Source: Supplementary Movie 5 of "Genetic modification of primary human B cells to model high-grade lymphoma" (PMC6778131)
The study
The authors set up a co-culture system for primary human germinal centre (GC) B cells outside the body, so that the cells can be genetically manipulated to study lymphoma genes.

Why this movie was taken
It is one of five time-lapse movies comparing culture conditions: GC B cells alone, feeder cells alone, and GC B cells on three kinds of feeder. Here GC B cells purified from paediatric tonsil are plated on YK6-CD40Lg-IL21 feeders. YK6 cells are adherent follicular dendritic cell-like cells from human tonsil, immortalised with TERT, P53dd and CDK4; this version also carries human CD40 ligand on its membrane and secretes the cytokine IL21. The feeders are irradiated in the paper's standard GC B cell culture. Single greyscale panel; it appears to be transmitted light, with no fluorescent marker described. It runs from plating to 132 h after; the frame interval is not stated (241 frames, so about 33 min if evenly spaced). No clock is printed. Scale bar 50 µm.

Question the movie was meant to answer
How do the number, appearance and arrangement of GC B cells on this feeder change, if at all, over the days after plating?

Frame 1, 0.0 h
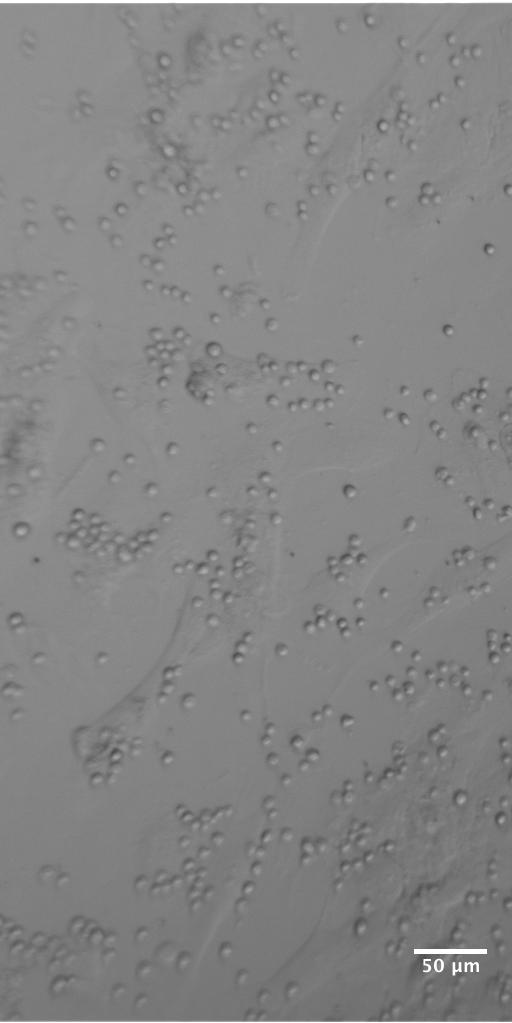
Germinal centre B cells normally live on a knife edge: in the tonsil they divide fast but die by apoptosis within hours to days unless follicular dendritic cells and T follicular helper cells keep rescuing them. This culture rebuilds that niche with one stromal layer. The YK6 feeders supply the follicular dendritic-like surface, while their added CD40 ligand and secreted IL21 stand in for T cell help. In other work, CD40 signalling drives NF-κB survival programmes and IL21 signals through JAK–STAT3 to support proliferation and differentiation. The movie tests whether these signals together sustain the B cells and let them expand.

At plating, the B cells are resting on the feeders as several hundred smooth, round cells, mostly about 8 µm across with some larger, possibly blast-like ones. Most are single or in loose groups a single layer deep, with no compact colonies. The feeders lie beneath as very flat, thin cells with faint long edges and granular central regions, spanning well over 100 µm. Several B cell groups sit over or along these feeder bodies, which may be early adhesion or simply uneven settling; one frame cannot separate them. Few cells look obviously shrunken, so the population probably starts largely intact, though shape alone cannot prove viability.

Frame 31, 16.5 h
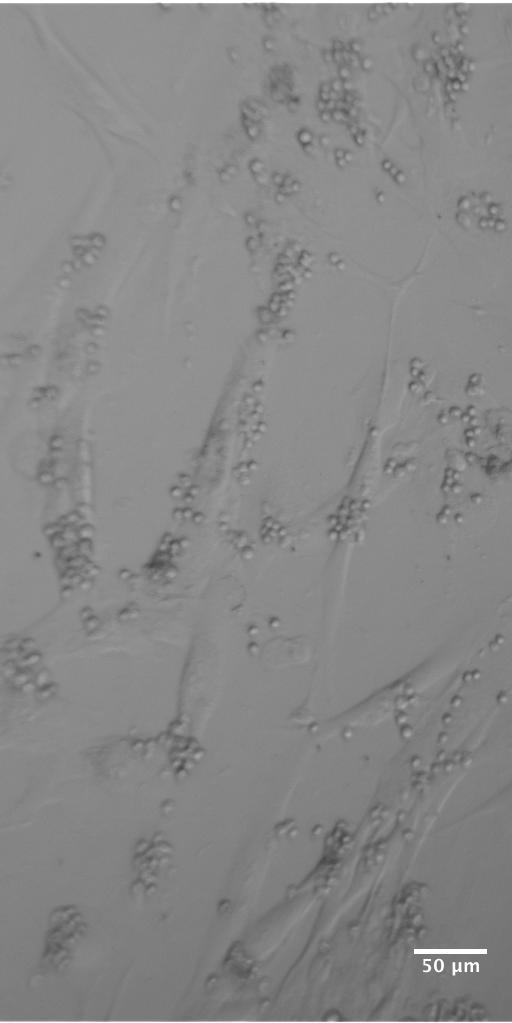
The B cells are being gathered onto the feeders, turning a scattered suspension into a set of contact niches. Grouping is already clear by about 3 h. By 16.5 h most B cells sit in compact clusters or files along feeder bodies and processes, leaving the open ground nearly empty. This favours adhesion over uneven settling, the question left open at plating. The paper's companion movies agree: over the same hours B cells plated alone barely cluster, while those on plain YK6 feeders gather about as strongly as here. The feeder therefore seems to be needed, and its CD40 ligand does not.

The feeders migrate and lengthen into spindles, and B cell groups shift with them, so part of the gathering is probably passive transport. B cells probably also crawl and bind: in other work, LFA-1 and VLA-4 grip ICAM-1 and VCAM-1 on follicular dendritic cells. The clusters remain fluid, with one large group assembling by 11 h and then breaking up and redistributing.

The B cells remain mostly small and round. Overlap makes counting unreliable, so the denser clusters show redistribution, not yet expansion.

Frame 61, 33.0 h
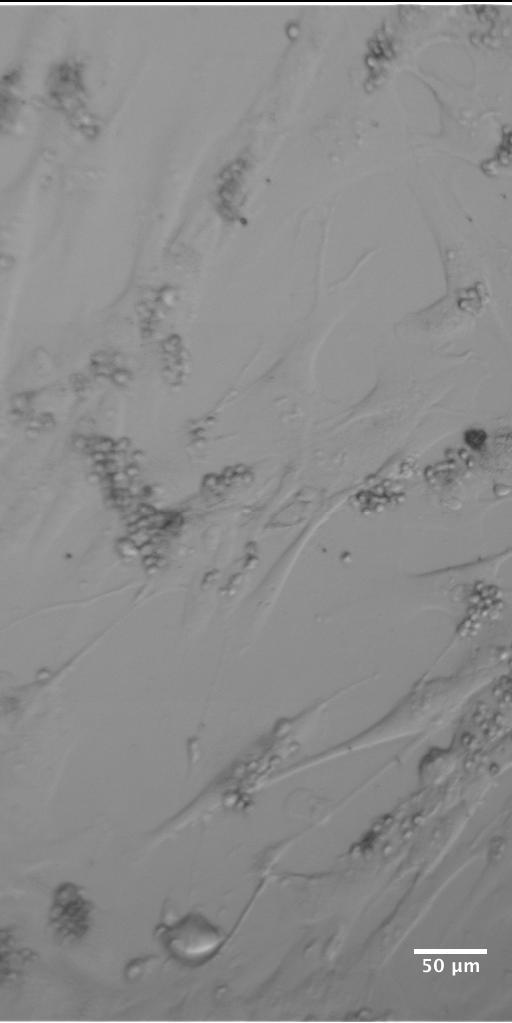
The feeder network is remodelling and carrying its B cells with it, so many loose files condense into fewer, denser clusters. In the clearest case, B cells pile up at the end of a long feeder process by about 25 h. The process then withdraws or thins out of view, leaving a compact ball at 27.5 h that joins a neighbouring group by 33 h. Feeder traction probably brings the groups together, and B cell–B cell adhesion, which CD40 signalling can strengthen, probably keeps them packed.

Fewer B cells are visible than at 16.5 h, and those that can be resolved remain small and round. Stacking, movement out of the field and death could all contribute, so expansion is still not evident.

A few feeders also round up, including one about 35 µm across still trailing a thin process at 33 h. This could be detachment, radiation damage or attempted division; the frames do not show which.

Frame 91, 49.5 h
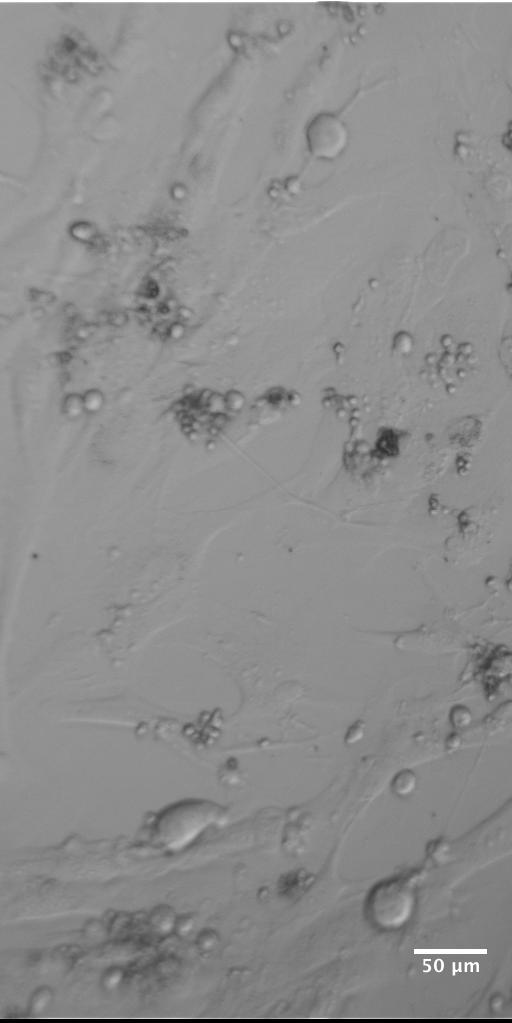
The B cells appear to be splitting into two fates: many small cells deteriorate while a minority grow into blasts, one of which now divides. The long file of smooth cells at 33 h breaks up, and by 46.8 h part of it is a dense ball of small, dark, irregular bodies. This suggests apoptosis and debris, although packing also darkens clusters. Among them, round cells about 11–18 µm across become conspicuous from roughly 38–44 h. Such growth fits CD40L and IL21 driving biosynthesis and cell-cycle entry, so survivors are probably being selected.

One isolated blast, about 18 µm across and alone through 47.9 h, is replaced in place at 48.4 h by two touching cells about 13 µm across, with no other blast near enough to have joined. Cleavage fell between frames, but this is a B cell division. Resolvable cells remain fewer than at 33 h, so net expansion has not begun.

Feeders repeatedly round up to 25–35 µm. The one near the bottom edge at 33 h collapses into a granular patch by 34.1 h and is gone by 35.8 h, while one beside the left B cells elongates and flattens by 46.8 h, so rounding can reverse. At 41.2–41.8 h two touching spheres at the bottom edge sit where one stood at 40.7 h, then flatten together, which may be a feeder division or two neighbours. The feeder-only companion culture shows similar spheres from about 40 h, so B cells are not needed to cause them.

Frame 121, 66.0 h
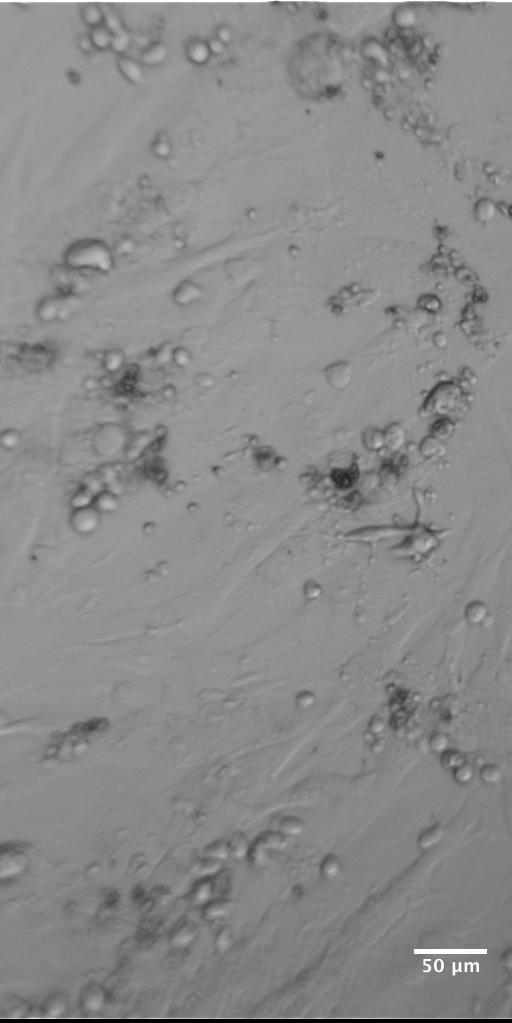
The surviving B cells divide again, so a small clone is now growing, although the gain is still local. The touching sisters born at 48.4 h stay together and swell to about 18 µm by 56.7 h. One is replaced by two smaller cells at 57.2 h and the other by 58.3 h, and the four gather into a tight group by 60–61 h. Two rounds of division from one blast thus take about 9–10 h per cycle, within the two to four divisions a day estimated for germinal centre B cells in vivo [PMC7614509]. CD40L and IL21 are probably supporting this cell-cycle re-entry. The group then loosens and mixes with other blasts, so by 66 h its members can no longer be assigned.

Similar enlarged cells, about 12–18 µm across, now form short rows and groups at several sites, some elongated as if crawling. The small, dark remnants persist among them, so death and outgrowth share the same feeder-associated clusters.

Feeders continue to round up, with several large spheres at 52–55 h but few at 57.8 h. One branched feeder contracts between 63 and 66 h, while a swollen, granular cell about 40 µm across, probably a failing feeder, appears at the upper edge. Feeder stress is likely, but death is unproven.

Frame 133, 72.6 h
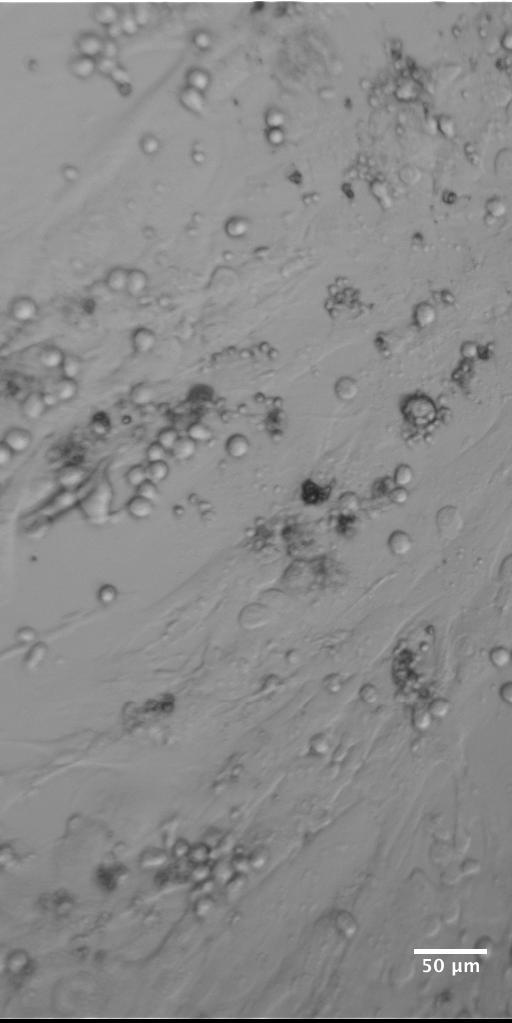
The surviving B cells are expanding beyond a single local clone. One swollen blast, about 17 µm across at 66.0 h, is replaced by two elongated cells at 66.6 h, fitting another division, although crowding leaves some room for a neighbour. Smooth, enlarged cells, mostly about 10-15 µm across, have become more numerous. The group of at least four noted at 66 h gives way to a larger, reshuffling population that forms a file of about ten by 72.6 h. New singles and touching pairs also occupy formerly open ground in the upper half. This fits CD40L- and IL21-supported proliferation, and blasts arriving from outside the field probably add to the increase. The blasts regroup from hour to hour, suggesting active crawling and loose adhesion, while dark remnants persist among them.

The branched feeder rounds up by 69.3 h, then is replaced by a broad, granular, ruffled patch at 69.9 h. Respreading seems likely, though collapse is possible. Near the lower left, another feeder is conspicuously swollen at 71.0–71.5 h, draws out into a spindle at 72.1 h and is gone by 73 h. Such brief rounding weakens death as its sole explanation, but neither respreading nor division is confirmed.

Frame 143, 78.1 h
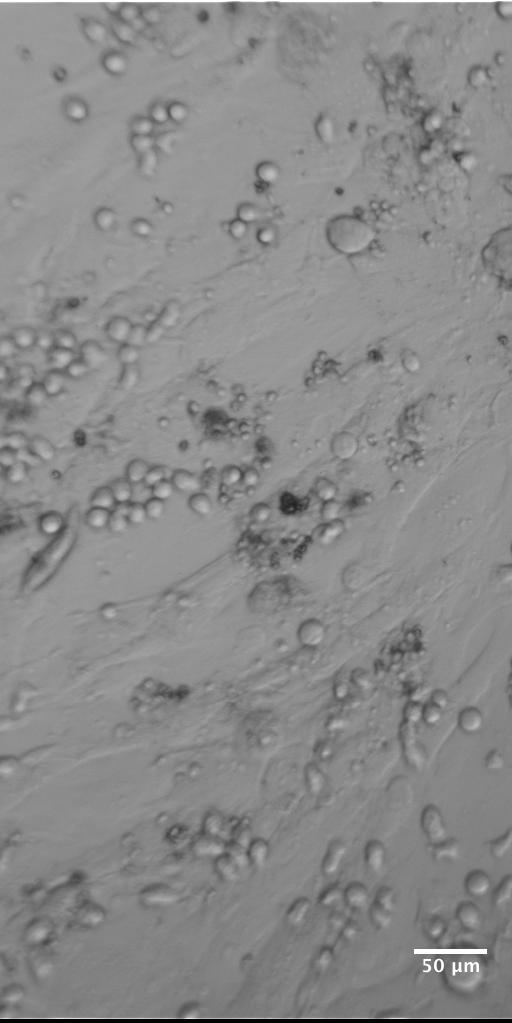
The surviving B cells keep dividing on the feeders, and another clear case falls in this interval. A lone blast beside the file swells to about 16–18 µm by 74.2 h. At 74.8 h two smaller cells touch in its place. By 75.3 h they have stretched and moved apart as if crawling, and they pair up again as rounder cells about 12 µm across by 77 h. Cleavage fell between frames, but the cell was isolated beforehand, so mitosis is the best reading. The file itself packs into a cluster, rising from about ten cells to about fourteen by 77 h, many of them smaller, then loosens without dispersing. The neighbouring left-edge group also grows, probably through both division and immigration.

Toward the lower right, many blasts are elongated, probably crawling, and some may have entered from outside. CD40L and IL21 signalling probably sustains this growth, while dark remnants persist.

One compact feeder near the centre becomes angular and then flattens between 73.7 and 78.1 h, supporting reversible rounding. Other feeders remain swollen, so stress is not excluded.

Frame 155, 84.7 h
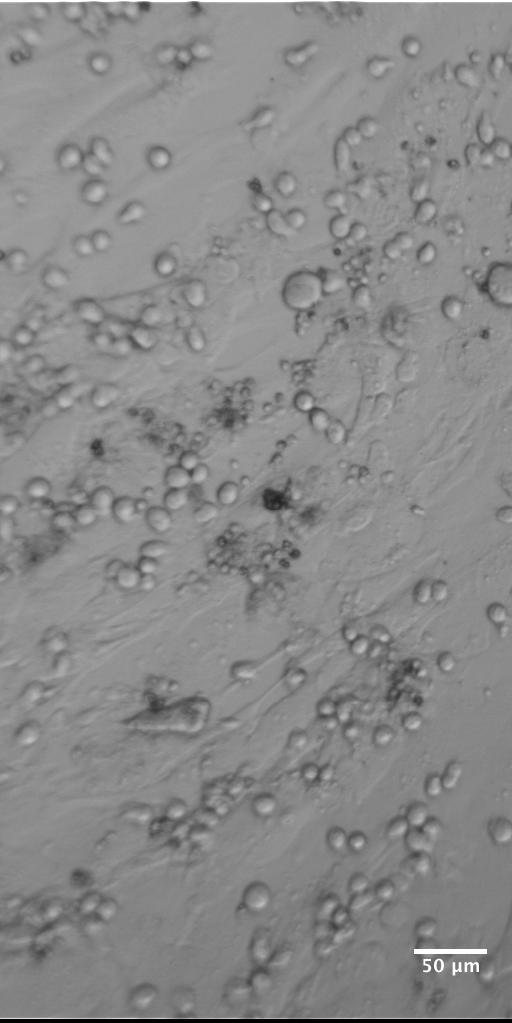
The B cell blasts are spreading from a few crowded clusters across most of the feeder layer as their number rises. The file-derived cluster stays packed at roughly a dozen cells until 81.4 h, then opens into a chain by 83.6 h and separate small groups by 84.7 h. Blasts beside the debris pile at lower right likewise gather by 80.3 h and loosen by 84.7 h. Adhesion therefore seems reversible, with crawling probably redistributing daughters to fresh feeder surface. Division feeds the spread: an isolated, rounded blast near the top, about 18 µm across at 80.9 h, becomes two smaller touching cells at 81.4 h, which have elongated and begun to separate by 82.0 h.

The upper right, sparsely occupied at 78.1 h, now holds many smooth singles, pairs and short rows, some drawn out like migrating cells. Both migration and continued division under CD40L and IL21 probably fill it. The dark remnants largely stay put, consistent with dead material stuck to feeders.

Feeder contraction continues: a spindle beside the left edge is gone by 79.2 h, and a thick wedge emerges at 83.6–84.2 h and is about 55 µm long by 84.7 h.

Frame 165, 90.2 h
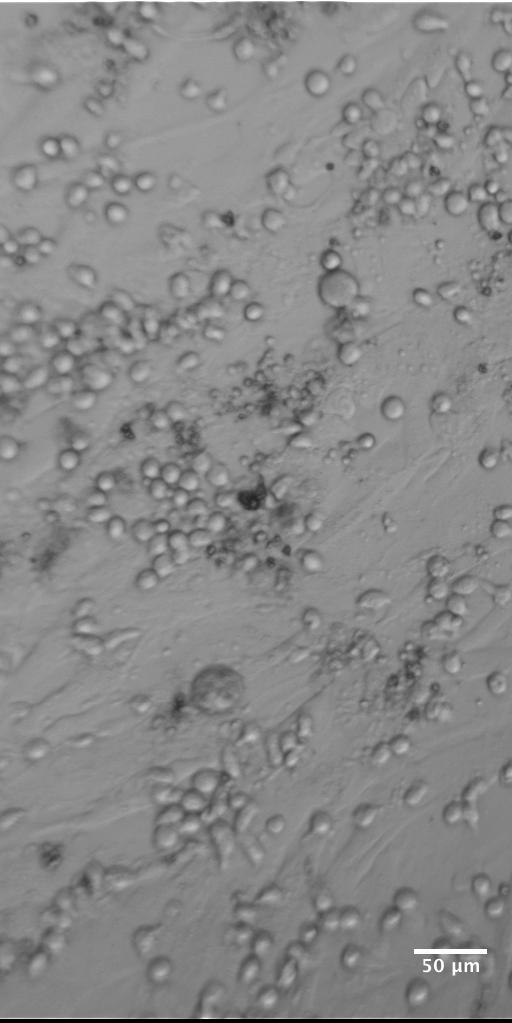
Blast numbers are climbing through a mix of division and recruitment, and crowded B cell colonies are re-forming on the feeders. Beside the dark debris, a handful of blasts, some about 15 µm across, becomes a knot with several cells nearer 10 µm by 87.5 h, then more than twenty closely spaced cells by 90.2 h. Division contributes directly: one large blast there at 86.9 h gives way to a cluster of small cells at 87.5 h, and another, about 16 µm across at the edge of the group at 87.5 h, is two smaller cells at 88.0 h. Division alone is unlikely to produce so many in under 6 h, so neighbours probably crawled in. The group along the left edge thickens within about an hour, by 85.8 h, which is too fast for the cell cycle and points to immigration.

Blasts around the lower-right debris gather until 88.5 h, then mostly leave, so clustering remains reversible.

The wedge-shaped feeder shortens, becomes oval by 86.3 h and is a granular sphere about 37 µm across by 88.5 h, apart from its attached debris. It stays round at 90.2 h; radiation damage and attempted mitosis both remain possible.

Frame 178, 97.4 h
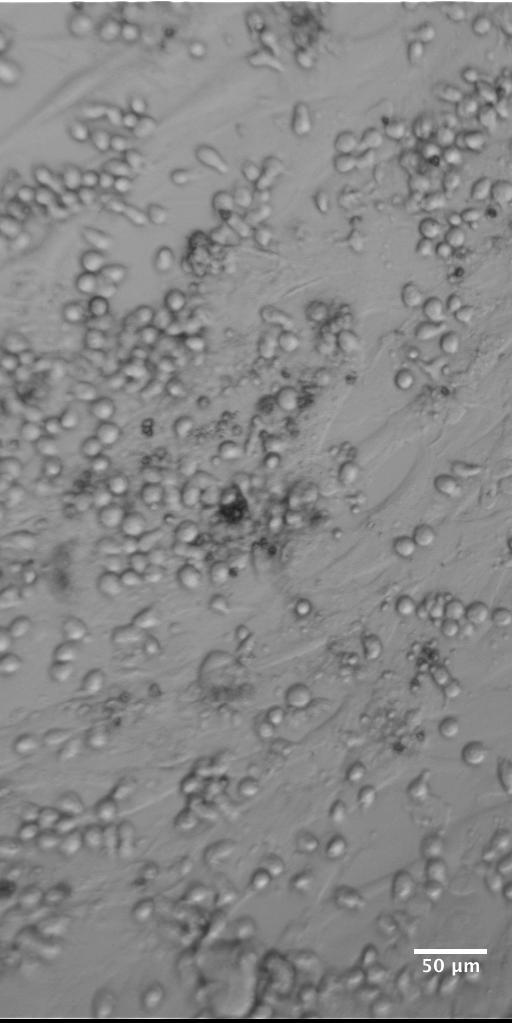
The B cell population keeps expanding, and the small blasts beside the dark debris now appear to be in a growth phase. At 90.2 h most are about 10-13 µm across; by 93.5-96.2 h more are nearer 15 µm and less tightly packed. This fits daughters rebuilding mass before another division, as CD40L and IL21 would support, although exchange with neighbours could also change the mix. No cleavage is resolved.

Blasts also spread into the upper left, where about a dozen cells become several dozen. A long file appears at the edge between 96.2 and 97.4 h, too fast for division alone, so crawling in from outside contributes. The group below it condenses by 92.4 h and loosens after 95.2 h.

The granular feeder sphere shows no split into two and fades to a faint outline by 96.2 h, favouring flattening or collapse over division. A swollen feeder higher up, which already has granular debris attached at 90.2 h, buckles at 91–92 h and is gone by 93.0 h. B cells and that debris occupy its place within half an hour, so it either collapsed or flattened; death is possible but not shown.

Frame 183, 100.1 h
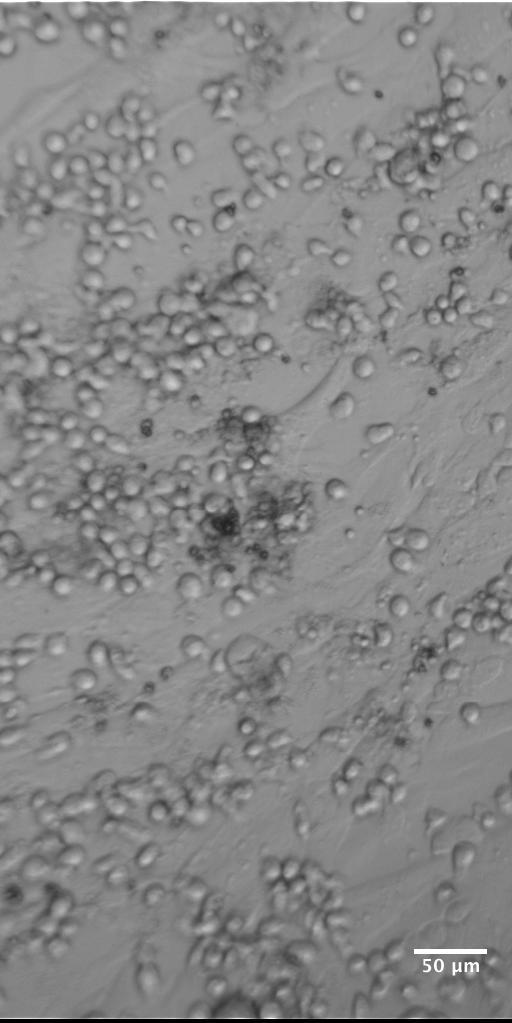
The B cells are crowding back around the debris as fast as they spread from it, so the culture now behaves as a fluid, growing colony. Blasts beside the dark pile, loose and often near 15 µm at 97.4 h, become clearly more numerous by 97.9 h, too quickly for division and so by crawling in. By 99.5-100.1 h many are nearer 10-12 µm, consistent with the division predicted from their growth phase, although exchange of cells could mimic it and no cleavage is resolved. Similar gatherings form across the lower half.

The feeders are probably still pulling on the layer. Remnants strung out above the pile draw together into a compact clump by 99.5 h, beside a long curved feeder edge, suggesting retraction. Another remnant shifts with the upper-left blasts, so not all debris is fixed in place. In the upper-right cluster, a sphere about 25 µm across, probably a rounded feeder, appears at 99.5 h as the surrounding B cells thin out.

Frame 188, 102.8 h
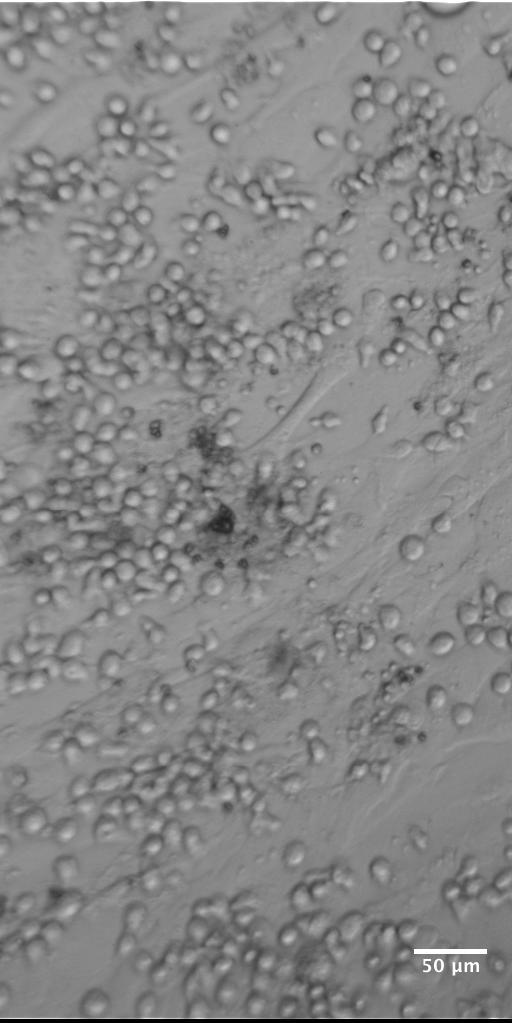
The B cells are still recruiting neighbours and re-sorting faster than they can divide. In the upper right, where they had thinned around the probable rounded feeder, they crowd back within about an hour, by 101.2 h, then spread below it into groups of small and medium blasts by 102.8 h. That speed points to crawling, with division perhaps adding to the local gain. The sphere is no longer distinct by 102.8 h and granular material lies in its neighbourhood, so it may have flattened, collapsed or been covered by B cells.

The group above the debris condenses into a dense mound by 102.3 h, then loosens and extends a row of blasts to the right, again showing reversible adhesion. No cleavage is resolved.

The feeders keep remodelling. The curved edge becomes a narrow, straighter process, while the nearby debris clump moves about 25–30 µm leftward and toward the darkest pile, which shifts only about 3 µm. A small remnant to the left moves about 7 µm the opposite way. Opposed movements support local traction by a feeder rather than drift of the whole layer.

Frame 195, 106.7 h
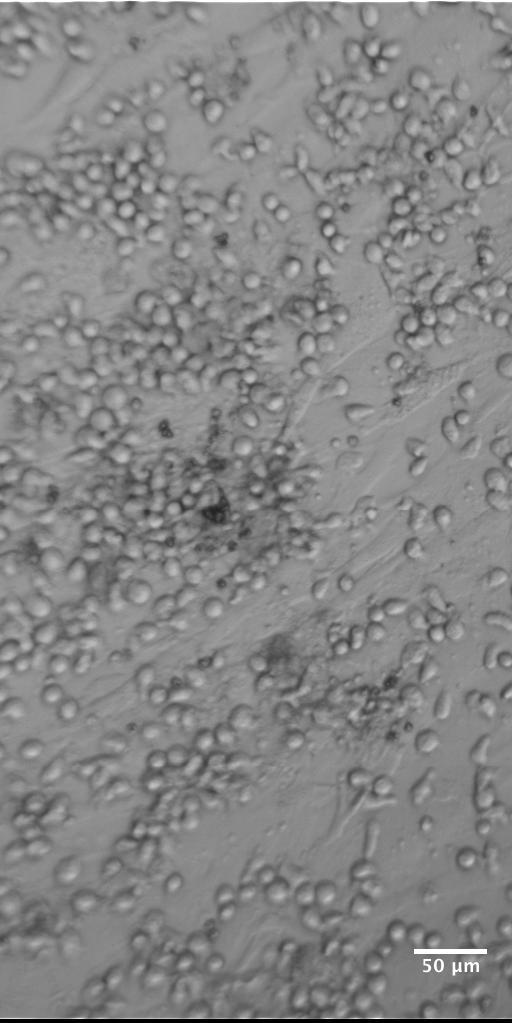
The B cells are still expanding and re-sorting together, and the colony beside the darkest pile may be in another round of division. Its blasts are mostly about 13 µm across and well rounded at 104.5 h, but by 106.2-106.7 h many are nearer 10 µm and crowd up against the pile. This fits growth followed by division, although small neighbours crawling in would look similar and no cleavage is resolved. Blasts of 15-17 µm persist just above, so the population is probably cycling out of step.

In the upper left, scattered blasts pack into a compact cluster of several dozen by 105.6-106.2 h. In the upper right, a tight group at 103.4 h opens into looser chains by 106.7 h. Both changes are fast enough to need crawling.

The debris clump drawn together by 99.5 h now thins into a string of dark bodies, perhaps because feeder tension relaxed or moving blasts disrupted it. A forked, spindly feeder becomes distinct toward the lower right by 106.7 h, showing that the stroma is still remodelling.

